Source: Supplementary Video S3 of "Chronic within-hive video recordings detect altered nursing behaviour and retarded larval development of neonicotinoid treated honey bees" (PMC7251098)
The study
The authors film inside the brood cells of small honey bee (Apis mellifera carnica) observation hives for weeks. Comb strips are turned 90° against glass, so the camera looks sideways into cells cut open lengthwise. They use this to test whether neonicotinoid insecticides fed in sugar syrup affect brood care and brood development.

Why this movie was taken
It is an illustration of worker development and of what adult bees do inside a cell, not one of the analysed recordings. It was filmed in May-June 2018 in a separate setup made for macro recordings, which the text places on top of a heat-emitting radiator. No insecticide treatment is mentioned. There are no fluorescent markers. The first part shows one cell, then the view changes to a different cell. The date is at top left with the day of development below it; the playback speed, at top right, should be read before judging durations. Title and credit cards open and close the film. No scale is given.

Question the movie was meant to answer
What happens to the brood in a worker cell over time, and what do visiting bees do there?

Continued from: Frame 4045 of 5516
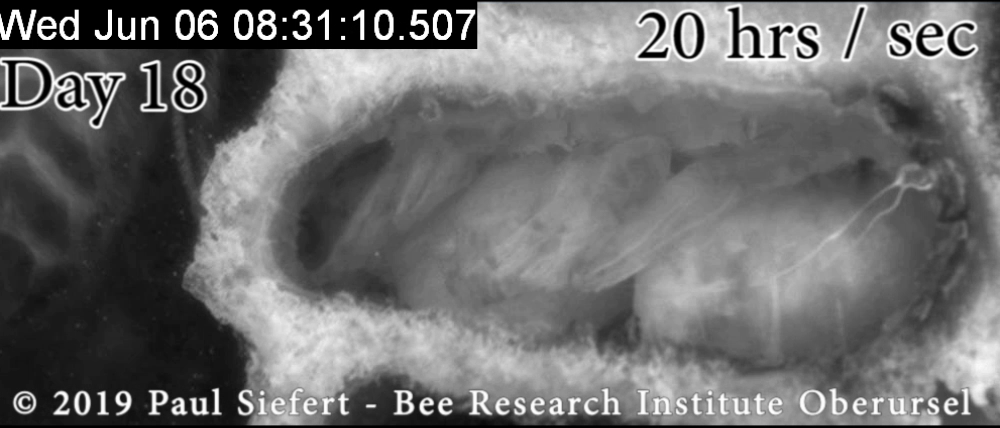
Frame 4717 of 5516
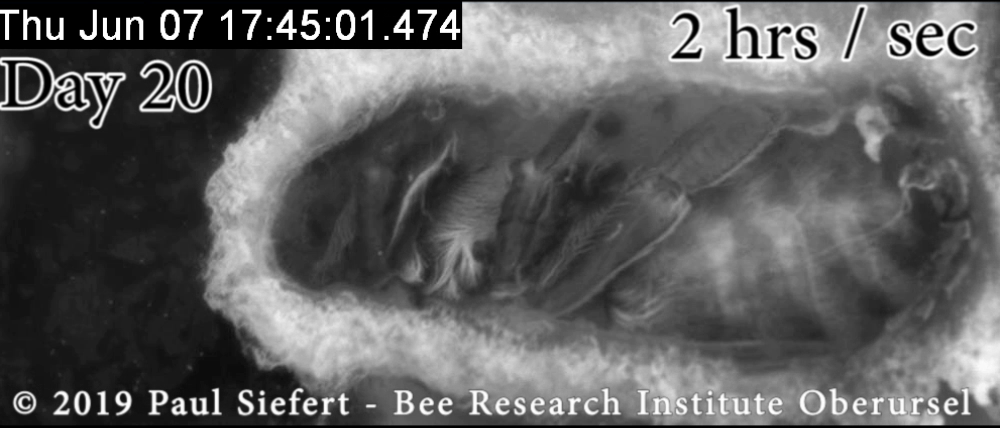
The bee has completed its final moult and is now a hairy, winged adult still sealed in its cell. Head and thorax darken further by late morning on Day 19. The legs then begin to lift, about half an hour before the main event. Around 12:28 to 12:39 the legs and body shift repeatedly as the thin pupal skin slips away, and a bright clump, probably that skin, gathers at the base. In other insects, eclosion hormone and related peptides drive such shedding as enzymes loosen the old cuticle.

The short wing sac crumples within about four minutes, and long pleated folds soon run along the wall toward the base. These are probably the wings, inflated by blood pressure, with bursicon later hardening them as elsewhere.

About an hour and a quarter after the skin is shed, hairs stand out from the thorax and legs. They were made beneath the pupal skin, lay flat at first and probably fluffed up as moulting fluid dried. By five hours the abdomen is banded. The broad hind leg carries the bristles that will hold pollen. The cap shows no chewing yet.

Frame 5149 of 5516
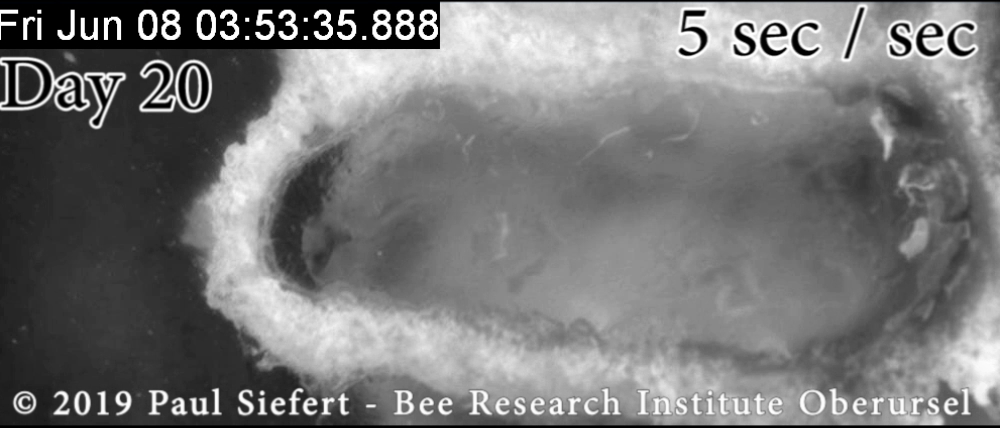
The adult worker has emerged, completing development within the film's Day 20. For roughly nine and a half hours she stays sealed in, shifting her legs and sometimes turning her body, while her cuticle and flight muscles probably finish maturing. From about 03:28 she rolls back and forth around her long axis, showing belly, side and back by turns, with her rounded, hairy thorax and folded wings in view. This confirms the wings I inferred earlier. In other work, emerging bees turn like this while their mandibles cut around the cap. Pale crumbs beside her head and forelegs between about 03:40 and 03:45 are probably cap wax she has bitten loose, though the bite itself is not resolved.

The exit is fast. At 03:53:06 her head still lies behind the cap; ten seconds later her thorax is at it, by 03:53:24 her banded abdomen is sliding out, probably pulled by her legs, and by 03:53:31 the cell is empty. The dark gap with a ragged inner edge at the cap end is probably her exit hole, lying behind the wax that remains against the glass. The lining she leaves is probably silk cocoon, with cast skins and perhaps dried waste at the base, for workers to clean before reuse.

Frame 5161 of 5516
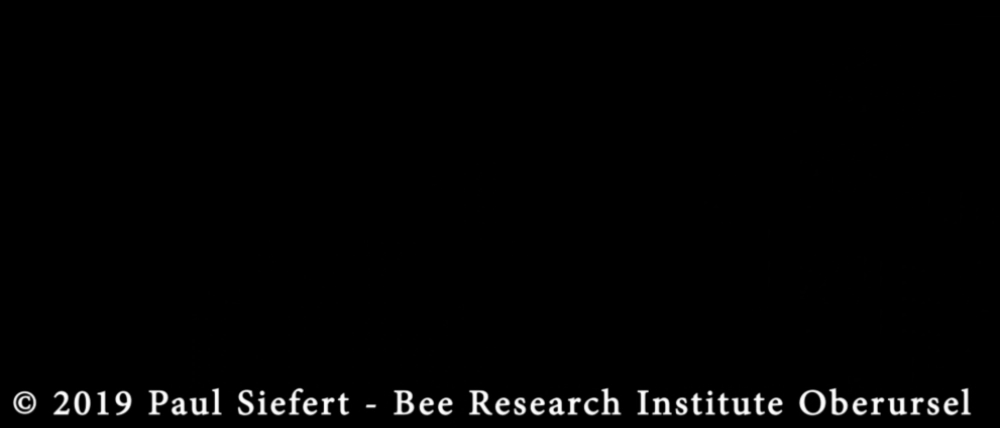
Neither the emerged worker nor her empty cell can be followed here, because the film fades to black after the emergence scene. The last view was of the vacated cell with its lining and remnants at the base, and no adult had come to clean it. Her later behaviour and the cell's reuse therefore remain unseen.

In other work, a newly emerged worker is still unfinished: her cuticle is soft, she flies and stings poorly, and eating pollen helps her fat body and hypopharyngeal glands mature. Cell cleaning is often her first task, and nursing follows within days, so the fed brood becomes the next feeder.

Her own laying was not filmed, but hatching, capping and emergence all happened in this cell. She took 16.5 days from hatching to emergence, 11.6 of them sealed. Capped workers kept at 35 °C emerge on day 12 (PMC4858150), so her brood warmth was probably near normal or slightly high.

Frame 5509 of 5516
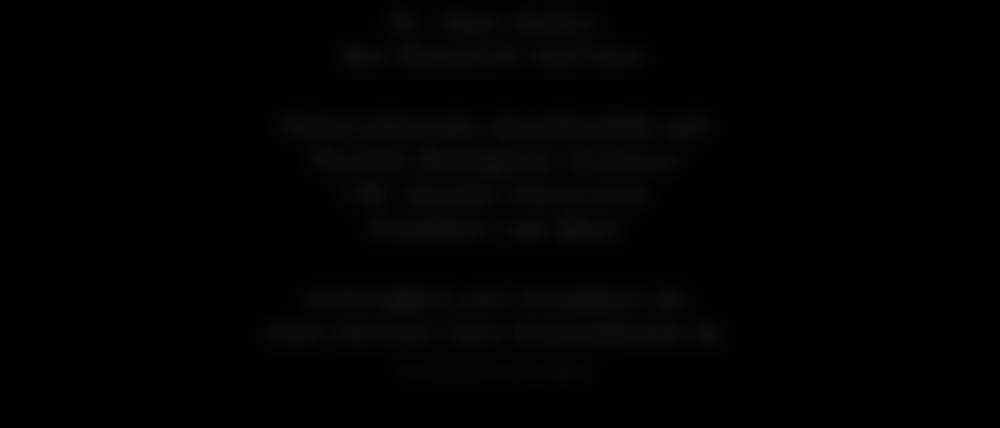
No bee or brood is visible here, since only the closing credits appear and fade, so this interval adds no evidence about the worker or her cell.

Taken as a whole, the film shows brood and adults sharing the work of development. The queen inspected one cell and laid. At a second cell, workers reached in with their antennae, entered head first, probably placed fluid droplets on the wall, extended the rims and sealed the larva in. Food transfer was never resolved, so feeding is inferred from those visits and the larva's growth. Once sealed, the bee relied on stored reserves and lined the cap with what is probably silk. Slow phases of growth, tissue rebuilding and tanning took days, whereas each visible moult took only minutes, probably because the new body was already built beneath the old skin and hormones timed its release.

The release of silk, heating by workers and the biting of the cap remain inferred. With no treated bees to compare, the film says nothing about insecticide effects.

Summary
A honey bee worker develops in one wax cell, first tended by adults and then sealed in with its stored reserves. On Day 0 the queen sampled a cell, backed in and left an egg within seconds. The film then moves to a different cell, whose laying was not filmed. There the embryo stayed in its shell until early Day 4, when the egg tilted for about nine minutes and dropped to the base as it hatched. The larva filled about half the cell within 97 hours, presumably fed by nurses. Workers sealed it in on Day 8, closing the gap in about 40 minutes. The larva began to move along the cell before the cap closed, turned over for about 30 hours and left what is probably a silk lining inside the cap. Waste was probably voided on Day 9, before it became a still prepupa late on Day 10.

On Day 12 it shed its larval skin in about eleven minutes, freeing preformed antennae, legs and wing pads. The eyes darkened by Day 16 and the head and thorax by Day 18. The final moult on Day 19 also took about eleven minutes, and the wings expanded. The adult left at about 03:53 on Day 20, 16.5 days after hatching.

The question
The movie answers this partly: clearly for the brood, less so for the visitors. The brood passes from egg (frames 685–853) to growing larva (1011–1585), spinning larva in a sealed cell (1981–2290), pupa (2797–4045) and adult (4717–5149). The queen inspects and lays in the first cell (157–661). Workers lean or climb in head first with their antennae forward (711, 741, 1091, 1181, 1431, 1561), and the rims lengthen and close into a cap (1541–1621). Glassy droplets on the wall (751–761, 1081) are probably fluid that workers brought in.

Food transfer, mandibles shaping wax and heating are never resolved, so feeding is inferred from the visits and from growth. Fast playback could hide most brief visits. The change of cell means that egg laying cannot be joined to the later stages.

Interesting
1. The rims lengthened in bursts, already during the egg stage and again before capping. Workers may adjust cell depth in steps, with brood odour prompting the later burst. I am sure of the lengthening, but not of its cause. Compare rims of empty cells, brood cells and cells given larval esters, filming the builders.

2. Bright strands slid rearward at the pupal moult and persisted beside the abdomen for days. They are probably cast tracheal linings still attached to the old skin (fairly sure). Dissecting pupae just after the moult and looking for spiral-ridged cuticle would test this.

3. Droplets hung on the cell wall before and just after hatching, and the bee took 16.5 days from hatching to emergence, against about 18 if a worker takes 21 days with three as an egg. Both could reflect extra warmth from the radiator: in other hives directly above heat, workers place clear droplets in brood cells, probably for cooling (PMC7968718). The link is a guess. Follow single brood with temperature sensors and droplet counts, with and without the radiator.

